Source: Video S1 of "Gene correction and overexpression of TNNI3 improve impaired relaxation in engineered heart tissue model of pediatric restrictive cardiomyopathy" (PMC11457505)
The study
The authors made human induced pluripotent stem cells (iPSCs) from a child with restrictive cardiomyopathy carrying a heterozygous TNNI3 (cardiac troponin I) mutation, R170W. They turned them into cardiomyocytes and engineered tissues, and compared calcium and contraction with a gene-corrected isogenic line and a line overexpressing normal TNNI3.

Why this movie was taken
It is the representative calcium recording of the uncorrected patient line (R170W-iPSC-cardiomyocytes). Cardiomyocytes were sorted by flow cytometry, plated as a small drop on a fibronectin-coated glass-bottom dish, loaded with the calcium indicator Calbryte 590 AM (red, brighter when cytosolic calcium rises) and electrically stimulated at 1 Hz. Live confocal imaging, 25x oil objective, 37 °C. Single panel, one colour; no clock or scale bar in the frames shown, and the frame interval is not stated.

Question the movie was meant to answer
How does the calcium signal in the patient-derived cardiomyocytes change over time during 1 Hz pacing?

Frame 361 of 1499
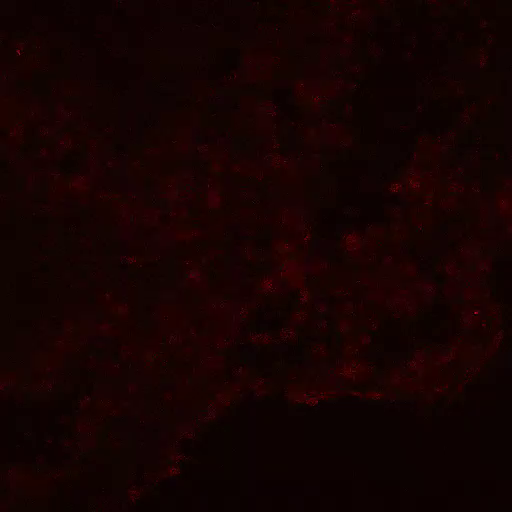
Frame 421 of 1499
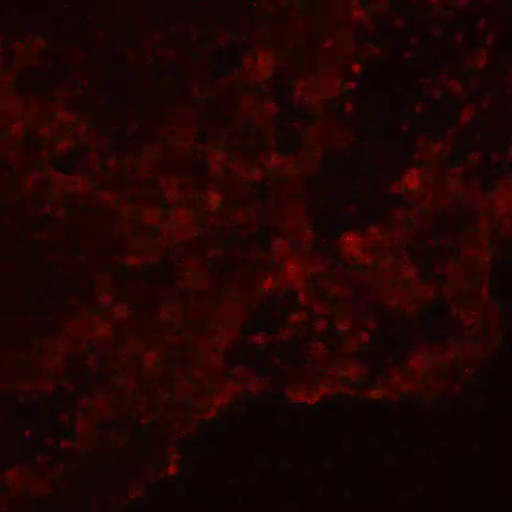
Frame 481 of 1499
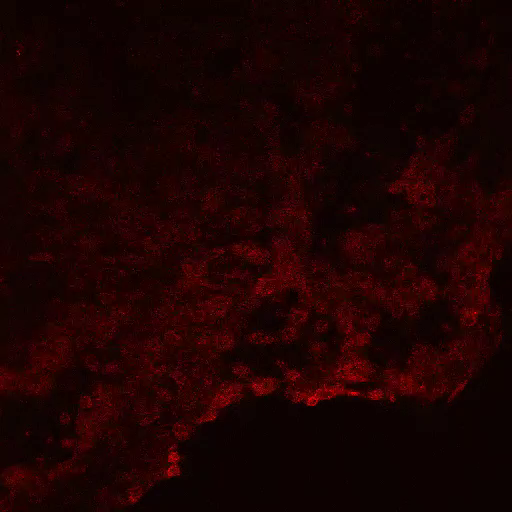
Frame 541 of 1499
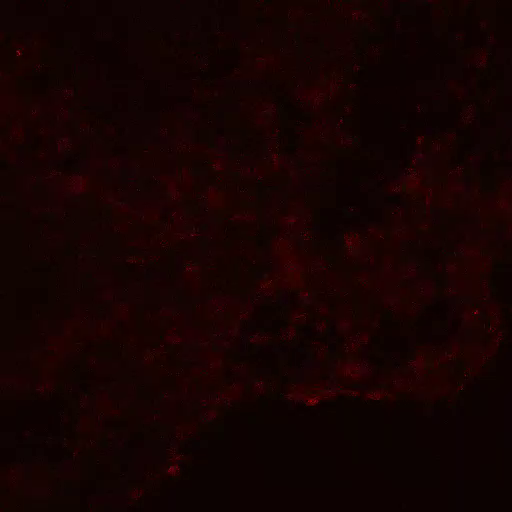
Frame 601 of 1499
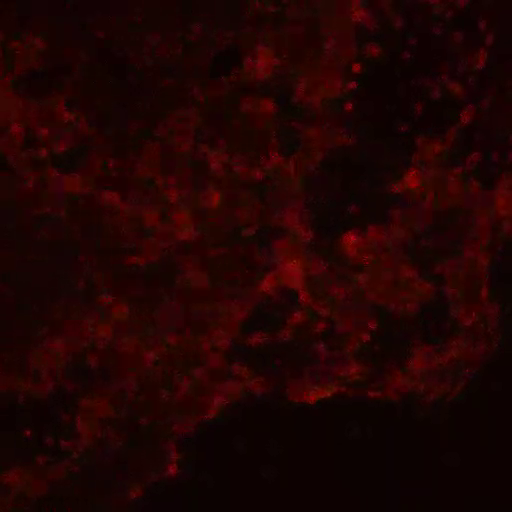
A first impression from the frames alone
The edge spot's extra calcium flashes seem locked to the paced beat: first at about 0.5 to 0.65 s after the upstroke, sometimes again about 0.3 s later. The notes report repeated local flashes but not their timing. Taking upstrokes every 90.3 frames (about 28, 118, 209 ... 1473), sampled bright moments at 257, 442, 535-541, 621, 706, 800, 985, 1070, 1156, 1255 and 1432 fall about 44 to 62 frames after the preceding upstroke, or 0.48 to 0.68 s if a beat is one second. Others fall later, at 283, 471, 557, 1201 and 1456, about 0.8 to 0.98 s after the upstroke. Several of these follow an earlier flash in the same diastole: 257 then 283, 442 then 471, 541 then 557, 1432 then 1456. Random sparks should be scattered through diastole. A roughly fixed delay would fit a store that refills after each paced release and then discharges locally, perhaps oscillating until the next stimulus: a confined delayed after-release that does not excite its neighbours. Inference: sampling is sparse, flashes during the transient would be hidden, and relaxation could move a bright edge fold through focus at a fixed phase.

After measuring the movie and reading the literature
One edge spot flashes calcium between paced beats
In one small spot on the edge of the patient heart-cell sheet, calcium flared up on its own after each of 16 paced beats, first about half a second after the beat began and then once or twice more, while the tissue beside it stayed quiet.

Three things should come first. The cause is untested: there is no receptor block, voltage recording or contraction block. The evidence is one spot in one movie. And the plainest test, flash phase against a uniform spread, does not reject uniformity.

What is seen is clear. On the free edge of the patient-derived sheet a small spot flashes two or three times in 16 of 16 complete diastoles, 37 flashes in all. They reach about half the paced response and last about 72 ms, while tissue to left and right stays quiet. The first reader's sparse sampling understated this: the repeat is the rule.

Is it tied to the beat? The first flash comes 0.535 s after the upstroke with SD 48 ms, tighter than an unlocked oscillator would give (p 0.002-0.025). Shuffling each diastole in time removes the peak (p below 0.001), in each half of the movie too (p 0.003-0.044). Against this, the tight timing needs the smaller flashes; with only large ones the scatter rises to 81-128 ms. Later flashes follow at 0.22-0.26 s and are not themselves locked. So the first flash is probably timed by the beat, and the later ones may simply follow it.

Is it calcium? A front crosses the spot the same way in 19 of 24 large flashes, tested with each flash left out (p = 0.00006); five run otherwise. The surround does not brighten and the dark rim does not change, which speaks against the edge sliding or folding into view. Larger flashes follow longer gaps (rho 0.55-0.61), as recovery of a store or its channels would give. The companion prediction, a larger paced release after a longer pause, was not significant. A confined calcium wave is the best reading; store refilling is inference, and a free-running oscillator in a poorly coupled cell remains open.

Elsewhere, two edge sites in the TNNI3-overexpressing movie flash without significant locking. The isogenic field shows none, although injected flashes were detected. One field per line cannot speak to the mutation.

The two calcium figures, the graphical abstract and the supplement figures show no such events, nor do the passages read. Nearest known are time-clustered diastolic releases in drug-treated rat trabeculae paced at 1 Hz. What is left is a single unreported human example of a known kind, worth a multi-field and receptor-block test.

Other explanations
1) Edge fold moving through focus: about 0.07. Against: 19/24 share an internal direction, outside ring unchanged, surround does not rise, 2-3 flashes per diastole. For: no calcium-insensitive channel; z motion cannot be excluded.
2) Free-running roughly 4 Hz oscillator in a poorly coupled, nodal-like or injured cell, not reset by pacing: about 0.25. For: uniform-phase tests not rejected, late flashes not locked, larger flashes alone not tightly timed, edge location. Against: circular shift in 4 of 4 half-sets and first-latency SD at thresholds 15-30.
3) Action potentials in an uncoupled cell, not store release: about 0.1. A front inside the spot argues against; voltage not measured.
4) Noise or compression: below 0.01; the left and right neighbours give 0-1 events.
5) A mutation effect: untested; one field per line, and flashes also occur in the TNNI3-overexpressing movie.

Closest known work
PMC6062622 (opened), the nearest: rat trabeculae paced at 1 Hz with caffeine and isoproterenol show up to three extra contractions per diastole, clustered at 310, 578 and 702 ms after a refractory gap, with confocal waves in only some cells. Same: repeated time-clustered diastolic release after each paced beat. Differs: rat tissue, drug-induced, many cells synchronised, earlier first event. Left as new: one edge spot in human TNNI3-R170W iPSC cardiomyocytes, no such drug named in the Methods passages read.
PMC3567046 (opened): hiPSC-cardiomyocyte sparks repeat at the same site but are called stochastic; FDHM 31 ms against about 72 ms here; no phase locking in the passages read.
PMC5612473 (opened): sinoatrial local releases timed from the preceding upstroke; different cell, spontaneous beating.
PMC8269190 (opened): RyR2-mutant mouse slices, waves after pacing stops, neighbours join in; here they do not.
PMC9061684 (opened in part): troponin-T mutant iPSC cardiomyocytes, buffering and alternans; different event.
Not opened, search hits only: PMC8718794, PMC6036197.

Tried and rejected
Uniform-phase KS and Rayleigh: not significant. First-latency SD with large flashes only: wide. Independent locking of the late flashes: not significant. Paced amplitude against pause since last flash: not significant, though single beats looked striking. Beat locking in S8: not significant. Mean FWHM of 98 ms had outliers and was replaced by the median. Front timing during the paced upstroke: unresolved (0.26 +/- 1.4 samples). A separate cell in S8 firing on every second beat is a 2:1 response, not this. Flashes during the paced transient were excluded as undetectable.

